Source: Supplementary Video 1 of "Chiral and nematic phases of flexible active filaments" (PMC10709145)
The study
The authors rebuild part of the bacterial division machinery without cells. Purified FtsZ, a bacterial relative of tubulin, forms filaments that grow at one end and shrink at the other (treadmilling). The membrane anchor FtsA recruits them to a flat supported lipid bilayer on glass. The authors combine microscopy with simulations to ask how properties of single filaments relate to large-scale organization.

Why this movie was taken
It is the basic description of wild-type FtsZ as its bulk concentration is varied to change filament density on the membrane. Seven TIRF panels in a row, left to right: 0.625, 0.9, 1.25, 1.5, 2.0, 3.0 and 5.0 µM FtsZ; FtsA is 0.2 µM in all, with ATP and GTP present. Grey level is Alexa488-FtsZ fluorescence at the membrane; brighter means more FtsZ. Images were taken every 2 s (0.5 frames per second). Each panel has its own clock (min:s) and scale bar of a few µm; the clocks may not all end at the same time, and contrast may differ between panels.

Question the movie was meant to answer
How are FtsZ filaments arranged on the membrane, and how do they move, at each FtsZ concentration?

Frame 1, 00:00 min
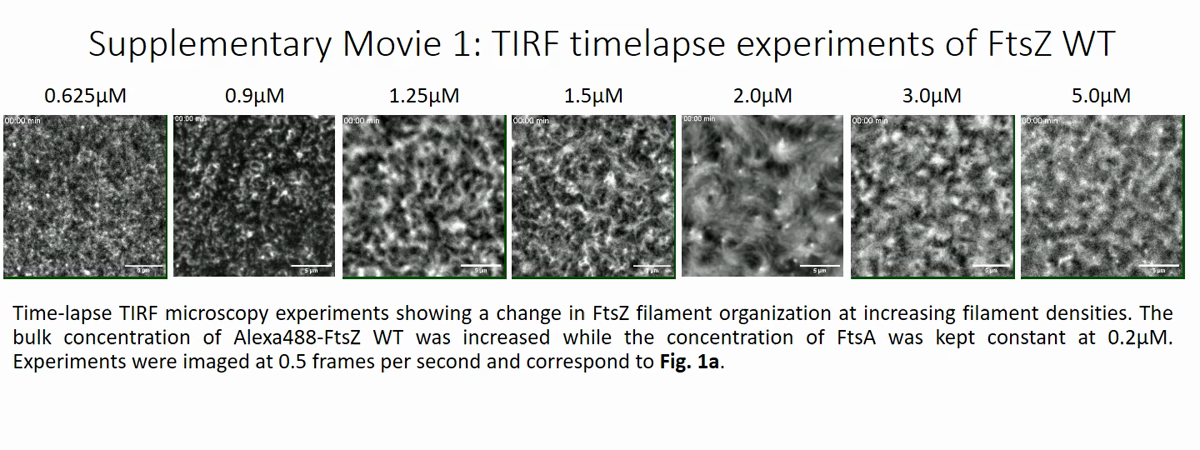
FtsZ polymerises with GTP into polar, single-stranded filaments that gain subunits at one end and, after GTP hydrolysis, lose them at the other. A treadmilling filament therefore advances although each subunit stays in place until it leaves. FtsA, itself ATP-binding, holds the filaments on the bilayer through its amphipathic helix, confining them to a plane where they must meet, cross or align. In cells this pair helps organise the division ring and distribute cell-wall synthesis around it. Here FtsA is fixed while FtsZ rises, so the experiment asks how crowding changes the collective pattern.

Filaments have already assembled on every membrane, and their arrangement differs with concentration. At 0.625 µM FtsZ forms only fine speckles, probably short or sparse filaments. At 0.9 µM it forms arcs and small rings roughly 1 µm or more across, as expected if membrane-bound filaments are intrinsically curved. At 1.25 and 1.5 µM curved bundles join into a mesh around FtsZ-poor gaps. At 2.0 µM long, gently curving streams lie side by side, and some wind around a small FtsZ-poor core, suggesting a swirl. At 3.0 and 5.0 µM the FtsZ layer looks denser and patchy, with individual bundles hard to resolve; one short, bright rod already stands out at 5.0 µM. Panel contrast may differ, so brightness cannot rank filament density, and a single frame cannot yet show treadmilling.

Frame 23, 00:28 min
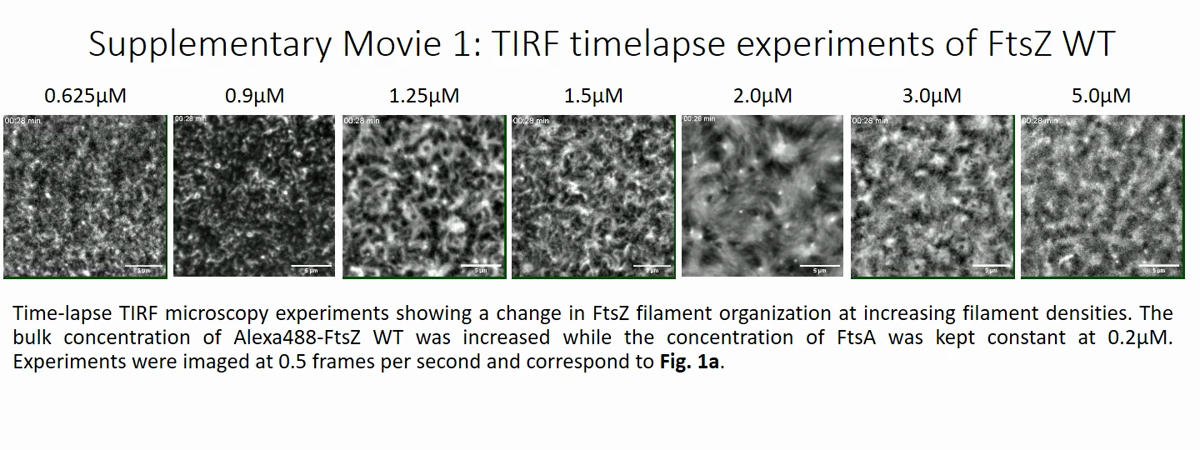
FtsZ keeps remodelling while each concentration keeps its own style of organization, as expected of a polymer layer in steady turnover. At 0.9 µM the clear rings present at the start are gone within about 10 s and most arcs are replaced within about 20 s, so most assemblies are short-lived, although a few bright spots and a tiny ring hold their sites. At 1.25 and 1.5 µM the filaments re-form the mesh more slowly with different strands and gaps. A compact FtsZ-rich cluster and a ring about 1.3 µm across, both there from the start at 1.25 µM, stay in place.

At 2.0 µM the broad, curving streams and the swirl stay nearly in place. That need not mean static filaments: those treadmilling along aligned neighbours could renew a stream without moving it. Crowding probably also limits turning. At 3.0 and 5.0 µM the patches barely shift, so the coarse pattern changes less the denser the layer is.

In similar reconstitutions FtsZ treadmills at 15-50 nm per second (PMC11473364), roughly 0.4-1.4 µm over this interval, which fits the scale of remodelling. Direction of travel cannot be read from so short a stretch.

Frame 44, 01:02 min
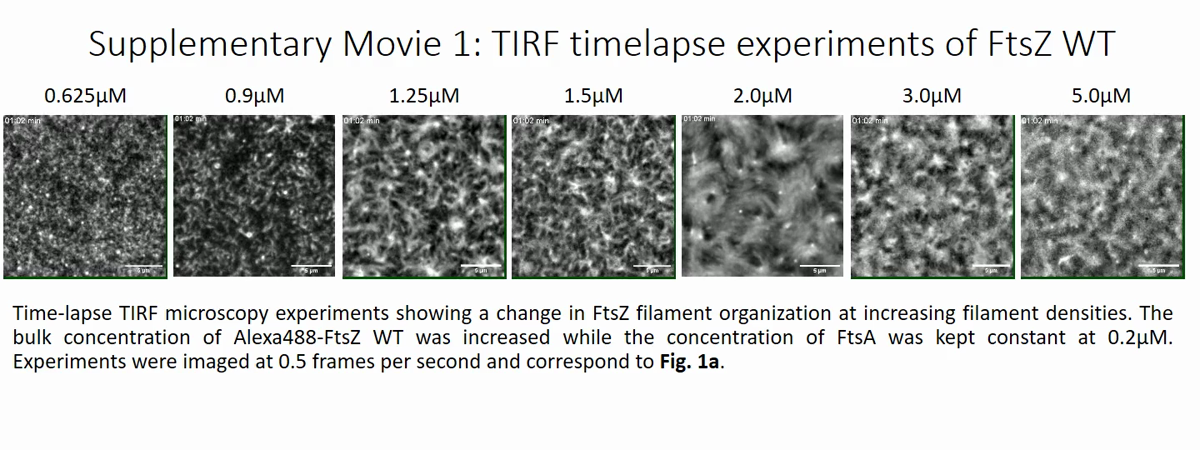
At intermediate densities FtsZ keeps turning over within a lasting pattern. At 1.25 µM the rounded mesh gives way to a more open web of thinner, branching strands, while the compact cluster and the ring noted earlier stay put. FtsZ-rich segments of that ring travel counterclockwise, at roughly 30-50 nm per second, while its centre does not move. This is what treadmilling along a closed path predicts: the ring persists while its filaments advance around it. At 1.5 µM strands and gaps also change places, but the mesh survives. Subunit exchange and filament reorientation could both do this.

At 0.9 µM more fine, curved filaments become visible, yet the tiny ring holds its position through most of the interval, at times looking filled in. Treadmilling around a closed path could keep it in place, though a stable aggregate is possible. At 0.625 µM FtsZ remains speckled, without a network.

At 2.0 µM the broad streams persist and bend around clearer FtsZ-poor gaps, consistent with neighbours constraining each other's direction. At 3.0 and 5.0 µM patches and gaps stay where they were, without forming comparable streams.

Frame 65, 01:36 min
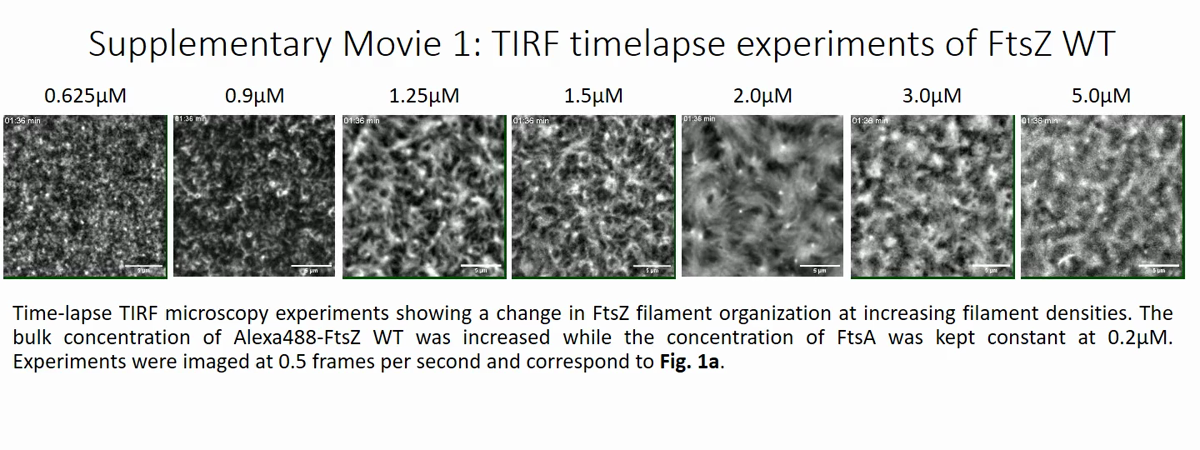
At 0.9 µM FtsZ supports two lifetimes on one membrane: loose arcs reshuffle within seconds, while FtsZ keeps returning to a few fixed sites. One small ring appears early in the interval, holds its place for roughly 20 s and then dwindles. A cluster of ring-like loops grows around a bright spot that has been there since the start. The tiny ring noted earlier remains clear until about 01:10 and then dims. Fixed spots suggest aggregates or membrane features that hold FtsZ, while the loops around them come and go as curved filaments close and open.

At 1.25 µM the ring that has circulated counterclockwise since the start is still closed, so it has outlived any one subunit, which stays about 8 s in similar systems (PMC11473364); treadmilling must have renewed it. Longer bundles cross the web around it. At 1.5 µM a ring also sharpens from about 01:16.

At 2.0 µM the streams persist, and FtsZ drifts clockwise around the small FtsZ-poor core at roughly 15-20 nm per second, making it the centre of a swirl. Alignment therefore slows remodelling without freezing it. FtsZ stays speckled at 0.625 µM and patchy at 3.0 and 5.0 µM.

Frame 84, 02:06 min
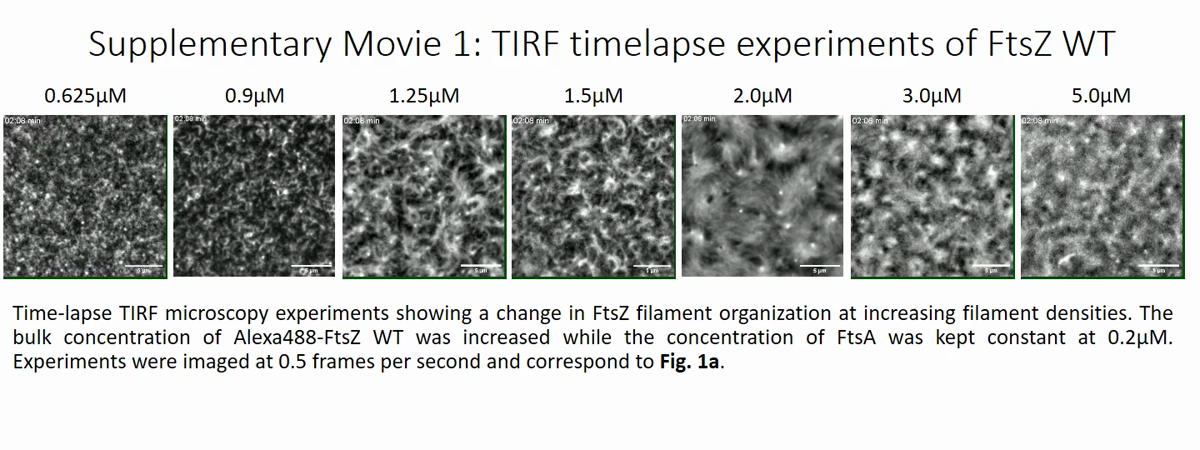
At 0.9 µM FtsZ is shifting from scattered arcs toward a more even cover of short filaments. By about 01:54 many look like slightly straighter streaks, some lying roughly parallel to their neighbours, and by the end they fill much of the formerly sparse background. Average FtsZ signal on this membrane is rising slowly, so continued recruitment to FtsA probably contributes, and more encounters would favour local alignment. The compact cluster of loops holds its place beside its fixed spot but becomes less prominent.

At 1.25 µM FtsZ gives up two of its most lasting structures. The compact cluster present since the start spreads out between about 01:36 and 02:00, so it was not an inert aggregate, and the ring that circulated for over a minute and a half opens at about 02:00. The rounded mesh loosens into finer, longer strands, and a long bundle persists while an elongated FtsZ-poor gap opens. Filaments released from closed paths could feed such strands.

At 1.5 µM one ring stays closed, with FtsZ travelling clockwise around it. At 2.0 µM streams keep winding around the FtsZ-poor core. FtsZ at 0.625, 3.0 and 5.0 µM keeps its previous organization.

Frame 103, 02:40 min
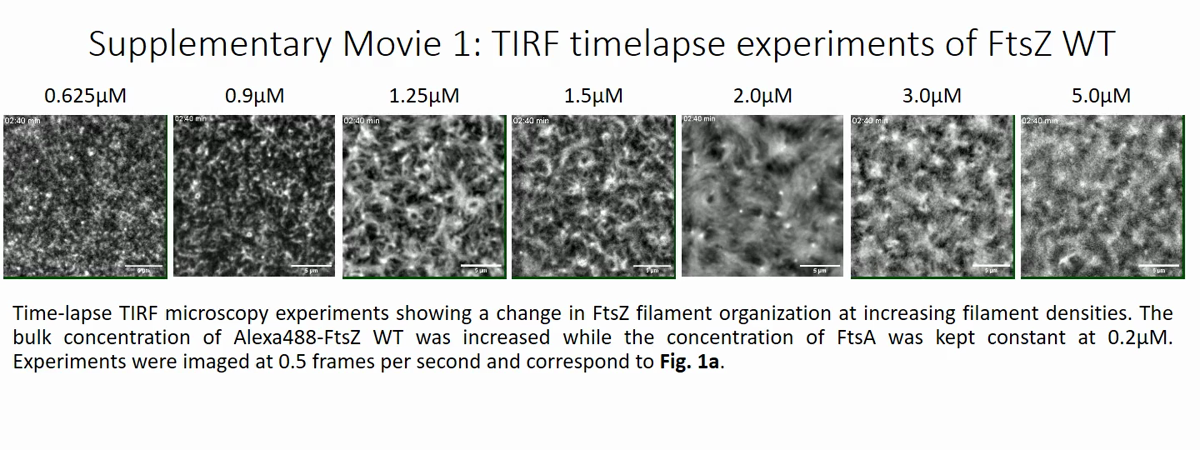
At 1.25 µM FtsZ swings back from long strands toward closed, swirling bundles. An elongated loop beside the long bundle, outlined at the start of the interval, rounds up by about 02:30 into a closed ring that still encloses an FtsZ-poor centre at 02:40, with FtsZ again moving counterclockwise along it. Other rounded loops, about 1-2 µm across, become distinct nearby. The loosening noted earlier was therefore a fluctuation, not a one-way change. Probably, curved treadmilling filaments that bend into a closed path recruit neighbours travelling the same way, while the surrounding web keeps turning over.

At 0.9 µM the more even cover does not last: short curved filaments gather again into uneven clusters. A tiny ring brightens around 02:18-02:22 at a site that has held FtsZ since the start, then dims without vanishing, as if a fixed feature gains and loses filaments.

At 1.5 µM the ring formed about a minute ago keeps its place and turns clockwise at 25-40 nm per second. At 2.0 µM the streams persist, curving around the same core. FtsZ at 0.625, 3.0 and 5.0 µM keeps its overall organization.

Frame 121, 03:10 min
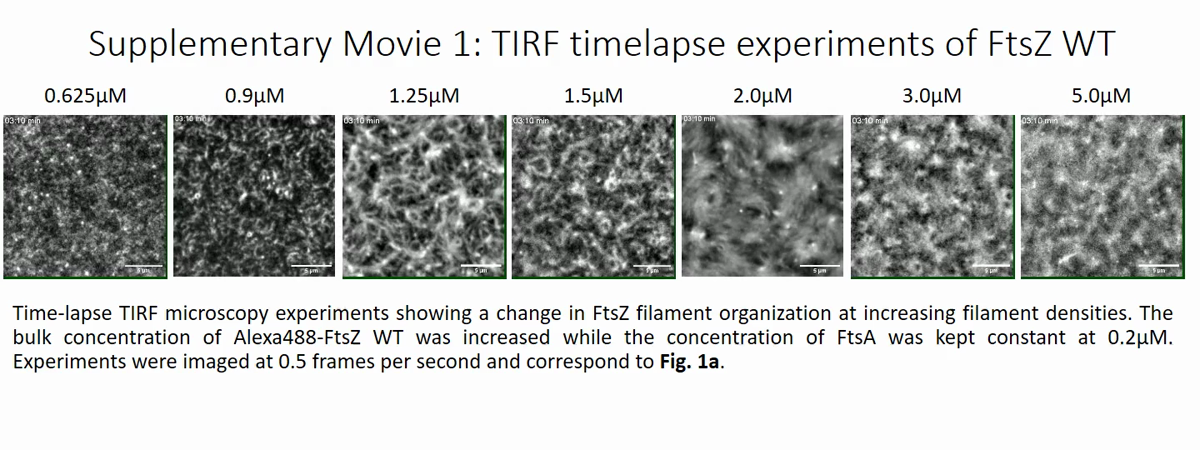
At 1.25 µM FtsZ again trades closed loops for longer, branching bundles, while one loop outlasts the filaments around it. Many small rounded loops open or lose definition from about 02:54, and extended strands cross the membrane by 03:10. The large loop beside the long bundle keeps an FtsZ-poor centre until about 03:04, then becomes less distinct and looks partly open. It has held its place for over 40 s, about five times the roughly 8 s a subunit stays in similar filaments (PMC11473364), and FtsZ has circulated along it counterclockwise at about 20-25 nm per second, so its FtsZ was renewed while the path persisted. Treadmilling filaments that leave a loop could feed neighbouring bundles, making the two forms interconvertible.

At 0.9 µM a compact group of loops brightens from about 02:54 around the fixed spot where the earlier cluster lay, suggesting renewed local recruitment, while short, curved streaks become clearer around it. At 1.5 µM two rings keep their places, one of them for nearly two minutes, so closed paths last longer here than at 0.9 µM. FtsZ keeps its streams at 2.0 µM, its speckles at 0.625 µM and its patches at 3.0 and 5.0 µM.

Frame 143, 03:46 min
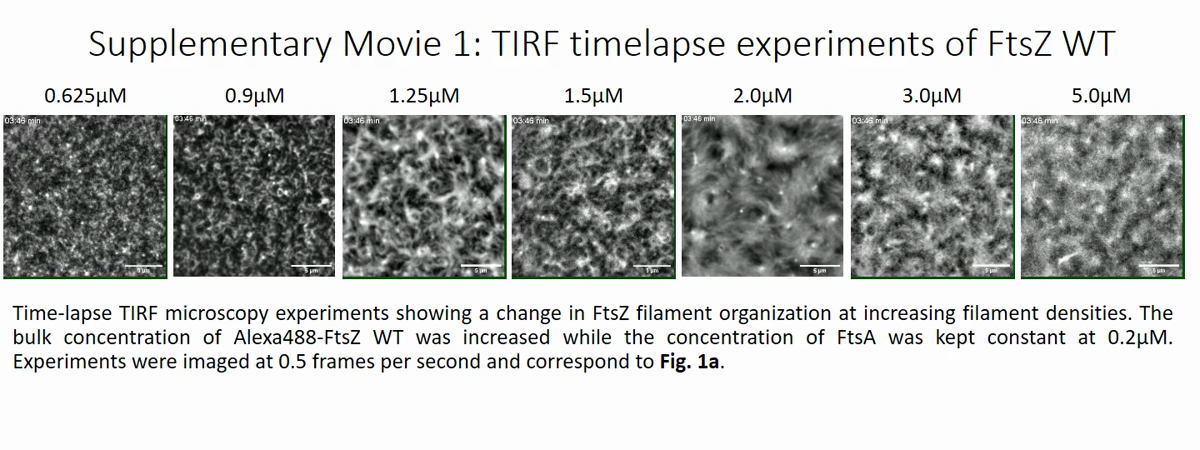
At 0.9 µM FtsZ moves its material out of compact loops and into a more connected layer of curved filaments. The loop cluster noted earlier stays in place and is still prominent around 03:28-03:34, partly as small rings, but by 03:46 little more than its fixed spot is obvious. Another small ring is clear around 03:34-03:38 at the site of the tiny ring seen in the first minute, then dims. Meanwhile short arcs meet end to end and side by side across the membrane, approaching the mesh seen at higher concentrations. Probably loops open or lose filaments faster than they recruit them, while encounters link the remaining arcs; exchange with the bulk solution could do the same.

At 1.25 µM FtsZ again favours rounded loops around FtsZ-poor centres over the long strands of 03:10, supporting reversible switching between these forms. At 1.5 µM two rings keep their places within the tangle, both turning clockwise. At 2.0 µM the streams persist, bending around a second, oval gap that has become darker, while they still wind around the first core. FtsZ remains speckled at 0.625 µM and patchy at 3.0 and 5.0 µM.

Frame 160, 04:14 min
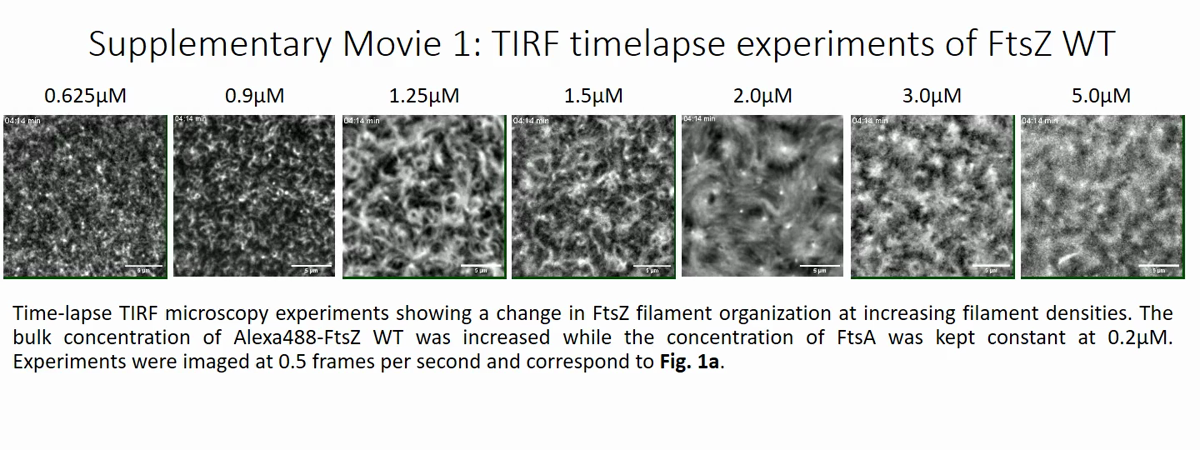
At 3.0 µM FtsZ starts a different kind of assembly: a short bright streak emerges at about 04:00 and is about 1 µm long by 04:14, with one end staying put while the other extends. Growth at one end only points to polymerisation or bundling onto a stable seed, unlike the treadmilling filaments around it.

At 0.9 µM FtsZ does not keep the connected layer it was building. A long arc still spans several neighbours at 03:50, but the strands lose definition from about 03:56, and by 04:14 mostly short, separate curved filaments remain. The softer look midway may be partly focus, but the final arrangement differs too. Links at this density therefore seem transient, probably because filaments shrink or turn away before enough neighbours reinforce the contact.

At 1.25 µM crowding seems to sustain longer contacts. Around 03:58 an elongated FtsZ-poor gap opens beside small rings; it partly fills by 04:14, while at least two rings keep their hollow centres. At 1.5 µM the two earlier rings persist.

At 2.0 µM finer filaments become visible within the streams, circling the core clockwise. FtsZ elsewhere keeps its earlier organization.

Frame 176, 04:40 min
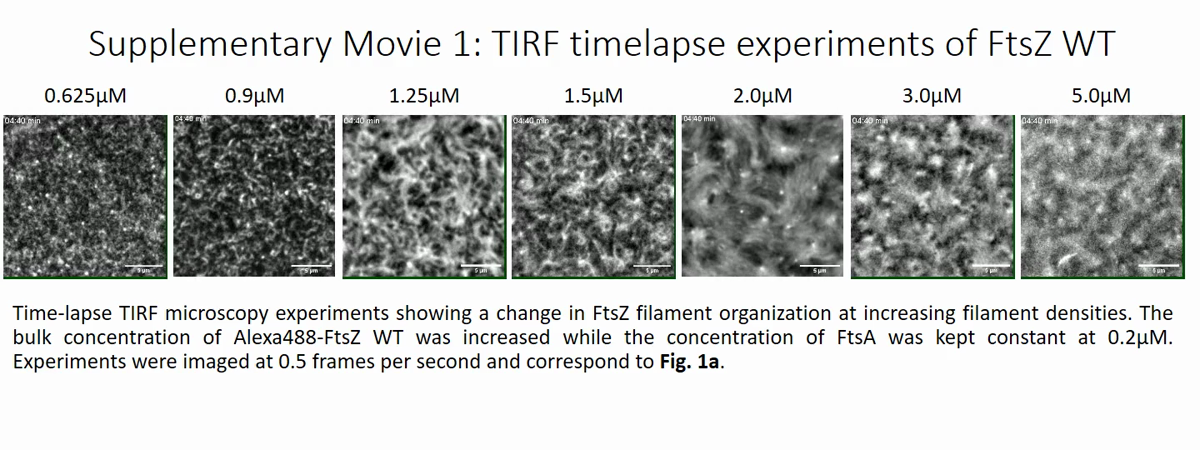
At 1.25 µM FtsZ lets several small rings go while longer bundles and one FtsZ-poor gap outlast them. A hollow ring near the gap is clear around 04:22-04:26 and fades by 04:34. Others, deeper in the web, keep open centres until about 04:32-04:34, but few remain distinct at 04:40. Strands now connect into the most continuous web so far, and the gap becomes darker and rounder. The rings probably last until their filaments shrink or merge into neighbouring bundles. Because other rings lasted a minute or more, ring lifetime clearly varies within one membrane. The gap may persist because surrounding filaments follow its edge rather than growing into it, though locally poor FtsA binding is possible.

At 0.9 µM FtsZ remains in short, separate arcs and spots, so the connected layer does not return. At 2.0 µM the streams hold their course around the core, which stays dark. At 3.0 µM the new rod lengthens further. At 5.0 µM the rod present since the start also stays in place and is slightly longer, about 2.5 µm, so both are probably bundles that add FtsZ but rarely lose it. The other concentrations keep their organization.

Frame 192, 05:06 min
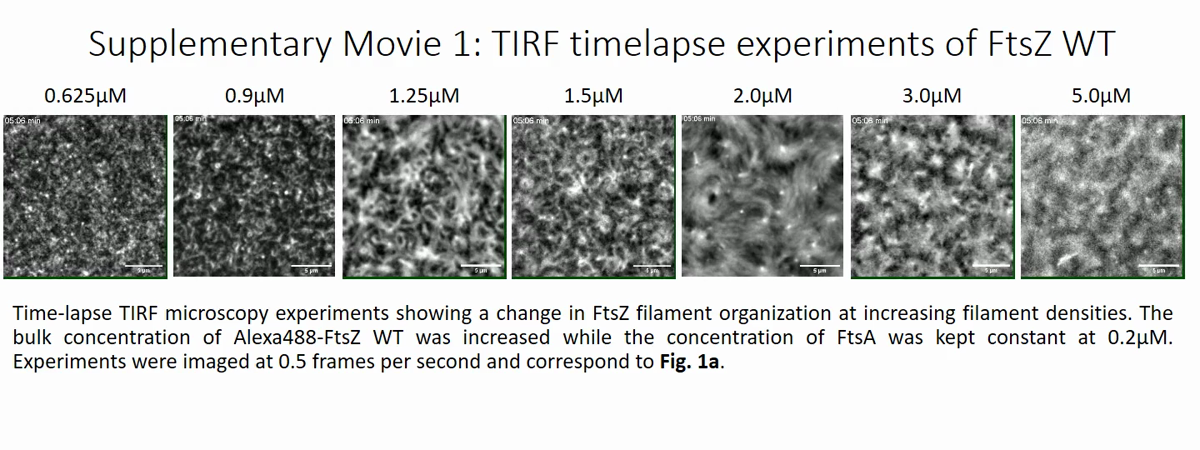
At 1.25 µM FtsZ closes the gap it had been skirting and gathers again into rings. The gap is still dark at 04:48, shrinks by 04:52-04:58 and is crossed by strands by 05:02. The membrane there can therefore bind filaments, which weakens the earlier suggestion of locally poor FtsA binding. Near the middle of the web a ring becomes clear around 04:58 and keeps its place to 05:06, with some FtsZ inside it. Smaller hollow loops sharpen nearby from about 04:52. Probably curved filaments treadmill into closed paths and capture neighbours, while others advance into open membrane.

At 1.5 µM a ring that first sharpened at about 01:16 is still closed, nearly four minutes later, and has turned clockwise for most of that time. Denser layers therefore do not prevent rings; they seem to let some last longer.

At 2.0 µM the core of the swirl widens to about 1 µm² and darkens from about 04:58, as if the circling filaments move slightly outward. At 3.0 µM the rod keeps extending at one end and is nearly 2 µm long. FtsZ at 0.625 and 0.9 µM and the patches at 3.0 and 5.0 µM keep their organization.

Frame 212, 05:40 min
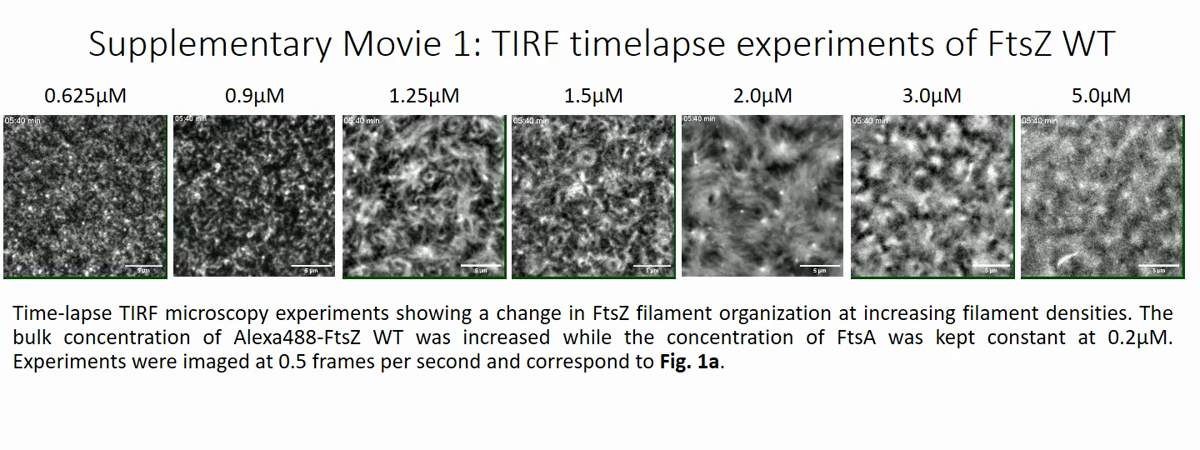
At 1.25 µM FtsZ holds one closed ring in place while the web around it turns over. The ring seen near the middle since about 04:58 blurs with the whole field, then is a compact loop with a clear FtsZ-poor centre from about 05:22 and is still sharp at 05:40. The finer look of the strands at that moment is mostly a return of focus. The ring has lasted roughly 40 s, but unlike other rings on this membrane it shows no clear circulation, so renewal by treadmilling is only probable here. At 1.5 µM the long-lived ring remains, now over four minutes old and still turning clockwise at about 35 nm per second.

At 0.9 µM FtsZ links into longer, wavy strands around 05:22-05:28, then returns to short arcs and spots, again showing brief contacts. A tiny ring brightens among them at one of the fixed sites.

At 2.0 µM the core of the swirl narrows by 05:40 but does not close, while the streams persist. At 3.0 µM the rod passes 2 µm, still growing from one end; the rod at 5.0 µM stays in place. FtsZ at 0.625 µM keeps its organization.

